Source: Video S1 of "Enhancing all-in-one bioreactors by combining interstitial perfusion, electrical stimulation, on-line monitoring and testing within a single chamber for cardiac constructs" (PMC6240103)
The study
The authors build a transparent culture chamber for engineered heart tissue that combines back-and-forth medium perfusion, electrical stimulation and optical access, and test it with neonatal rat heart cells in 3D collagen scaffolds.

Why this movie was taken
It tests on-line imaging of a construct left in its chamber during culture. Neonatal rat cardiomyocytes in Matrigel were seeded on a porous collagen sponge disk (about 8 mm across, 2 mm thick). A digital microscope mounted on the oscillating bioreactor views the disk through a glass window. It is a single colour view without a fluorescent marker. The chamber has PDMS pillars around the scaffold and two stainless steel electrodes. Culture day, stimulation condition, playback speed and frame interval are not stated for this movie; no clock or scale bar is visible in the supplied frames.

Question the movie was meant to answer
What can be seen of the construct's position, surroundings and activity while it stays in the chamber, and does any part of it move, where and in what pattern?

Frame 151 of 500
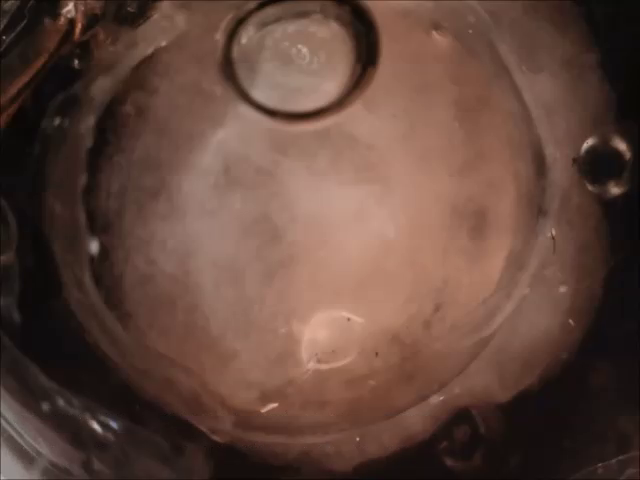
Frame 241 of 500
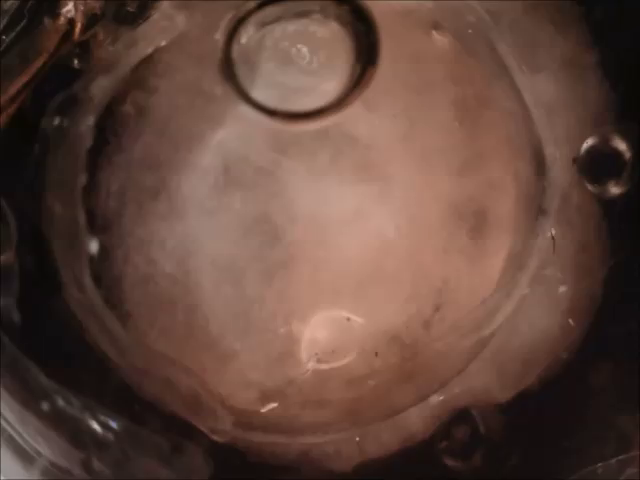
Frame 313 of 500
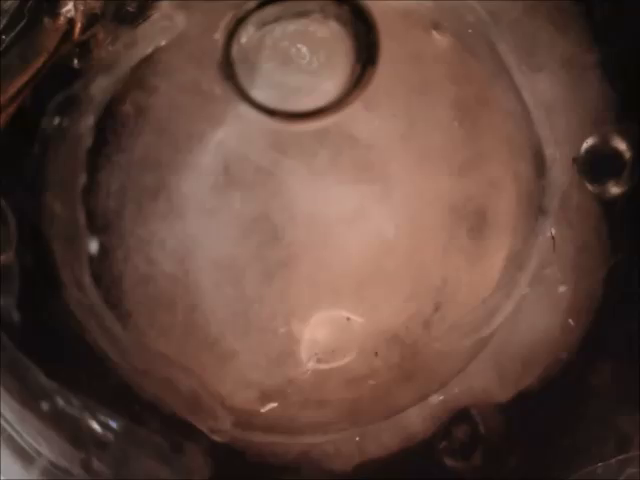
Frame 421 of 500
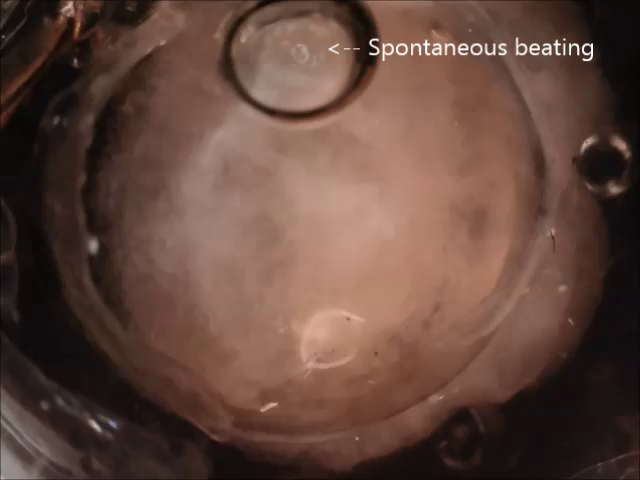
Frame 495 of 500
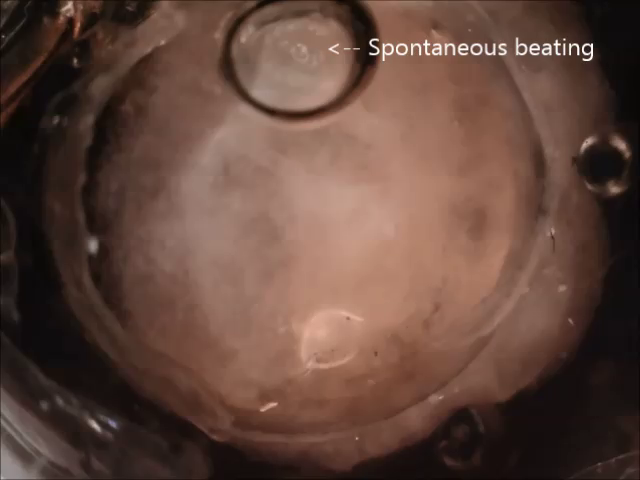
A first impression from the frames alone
Local rhythmic beating is visible only through the bubble. My frame-by-frame notes record 11 dimmings of the ring's bright arc (frames 317, 335, 351, 371, 385, 405, 425, 443, 459, 475, 493). The ring hardly shifts sideways, and the gap edge, pale streak and raised patch show no matching rhythm. The contact sheets are too sparse to recount the beats. The authors label the spot as spontaneous beating. An air-covered wet surface reflects light strongly, so a small tilt can change brightness without moving an edge. The bubble may therefore act as an unplanned contraction sensor, and beating elsewhere in the disk may be hidden. Alternatively, the bubble supplies oxygen or unloads the cells beneath it, so that only those cells beat.

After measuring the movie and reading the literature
Beating shows at one glint under a bubble
In one clip of lab-grown rat heart tissue, one of 234 bright spots, seen through a gas bubble, dims 11 times in the last third of the clip and never before, but heavy video compression leaves open whether the rest of the tissue is still or merely too faint to see moving.

Engineered rat heart tissue lies behind a window with a gas bubble over one margin. The first reader's count holds: a small bright crescent inside the bubble dims at 11 of 11 listed frames, recovers more slowly and hardly shifts. I then tested every compact highlight in the scene. One of 234 follows all 11 beats; the next best follows 3. This is one clip of one construct.

What cannot be tested comes first. There is no calcium or voltage signal, no bubble-free view of the spot and no contraction block. Contraction as the cause is therefore inferred, though it is by far the simplest account and is the authors' own label. Tilt or defocus of a reflective surface is a likely but unproven mechanism.

Two results weaken the reader's interpretation. First, 12 of 13 highlights under the bubble stay still at every beat, so lying under air is not sufficient to reveal beating. Second, the video cannot say whether the rest of the disk beats. Artificial two-pixel contractions in the smooth centre disappeared on re-encoding, although half a pixel to one pixel was kept at the streak and gap edge. The silent smooth tissue is uninformative. The oxygen or unloading idea has no direct support; the other two movies show beating with no evident bubble, in other recordings, so they do not test this spot.

The crescent is also still for about the first 315 frames: 0 of 143 steps resemble a beat, against 18 of 86 later. A real pause is plausible, and pauses over 3 seconds are known in neonatal rat monolayers. Yet this is not secure. When I pasted the real dips into an early frame, re-encoding kept 11 of 11 at mild compression but 8, 4, 5 and 1 of 11 at stronger settings. An encoder that later kept 11 of 11 would hardly lose 17 equal beats, but it could lose smaller ones. A still image or slow zoom added in editing is also possible; similar drift and block updates before and after only favour live footage.

The paper already reports the main event. Its arrow marks this ring, and the text lists bubbles and spontaneous beating as things the microscope shows. Figures 1, 4 and 5 do not plot it. What remains new is small: beat times, a quiet opening and the single responsive highlight. A bubble as contraction sensor is a suggestion. Imaging calcium while moving the bubble would decide it.

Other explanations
Extent and cause: (1) local beating at this spot, bubble incidental or only making the glint, about 45%; for: 1 of 234 highlights; against: smooth tissue cannot be judged. (2) Wider beating hidden by compression, about 38%; for: a check and widespread motion in S2/S3; against: other highlights still, and S2/S3 are other recordings. (3) Bubble makes these cells beat by oxygen or unloading, about 6%; against: S2/S3 beat without an evident bubble; no comparison possible. (4) Gas, medium or chamber pulsation, about 5%; against: 12 neighbours under the bubble are still; a rim highlight follows 3 of 11, weakly. (5) Electrical capture, about 3%; protocol 1 Hz, intervals 14-20 frames. (6) Pure codec artefact, about 3%.
Still first part: real pause about 50%, edited or stalled image about 25%, weak earlier beats dropped by compression about 25%. Pasting the actual dips into an early frame and re-encoding kept 11, 8, 4, 5 and 1 of 11 at crf 24, 28, 31, 33, 36. The average dip kept 6 of 9 at crf 28 and 3 of 9 at crf 33. The real file kept 11 of 11 later, so complete loss of about 17 equal beats is unlikely, but smaller ones could vanish. Drift and block updates are similar before and after, which favours live footage, but a slow digital zoom would look alike.

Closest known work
Nearest, opened: PMC6240103, the source: same ring labelled as spontaneous beating, bubbles mentioned separately. Left as new: only the beat times, the quiet opening and the 1-of-234 count. PMC4452796, opened: neonatal rat monolayers with variable periods and pauses over 3 s between faster bursts, a fraction 0.05-0.24 of samples depending on substrate; same kind of intermittency, but 2D and no bubble. PMC7511828, opened: higher oxygen changes contraction and relaxation of human iPSC-derived sheets; bulk gas, no bubble. Search results only, not opened: PMC9352283 and PMC10386560 (remote speckle sensing of heart motion), PMC6895104 and PMC5805275 (video measurement of cardiomyocyte contraction).

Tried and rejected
Rhythm elsewhere: secondary tiles at the bubble rim were driven by one or two beats; a rim highlight fell at 3 of 11, too few to claim a pulsing rim. The 15-20 frame power map is contaminated by the caption. A splice at frame 313: its 195 changed blocks match other refreshes (146-212), so it is no evidence of a cut. Slow drift is shared by chamber parts (about 1.1-1.2 px at the electrode from frame 61 to 481), so it is not tissue motion. Compression tests went partly against the quiet-opening claim; its probability was lowered. Eight searches gave no direct precedent for a bubble as contraction sensor; that is weak evidence of absence.

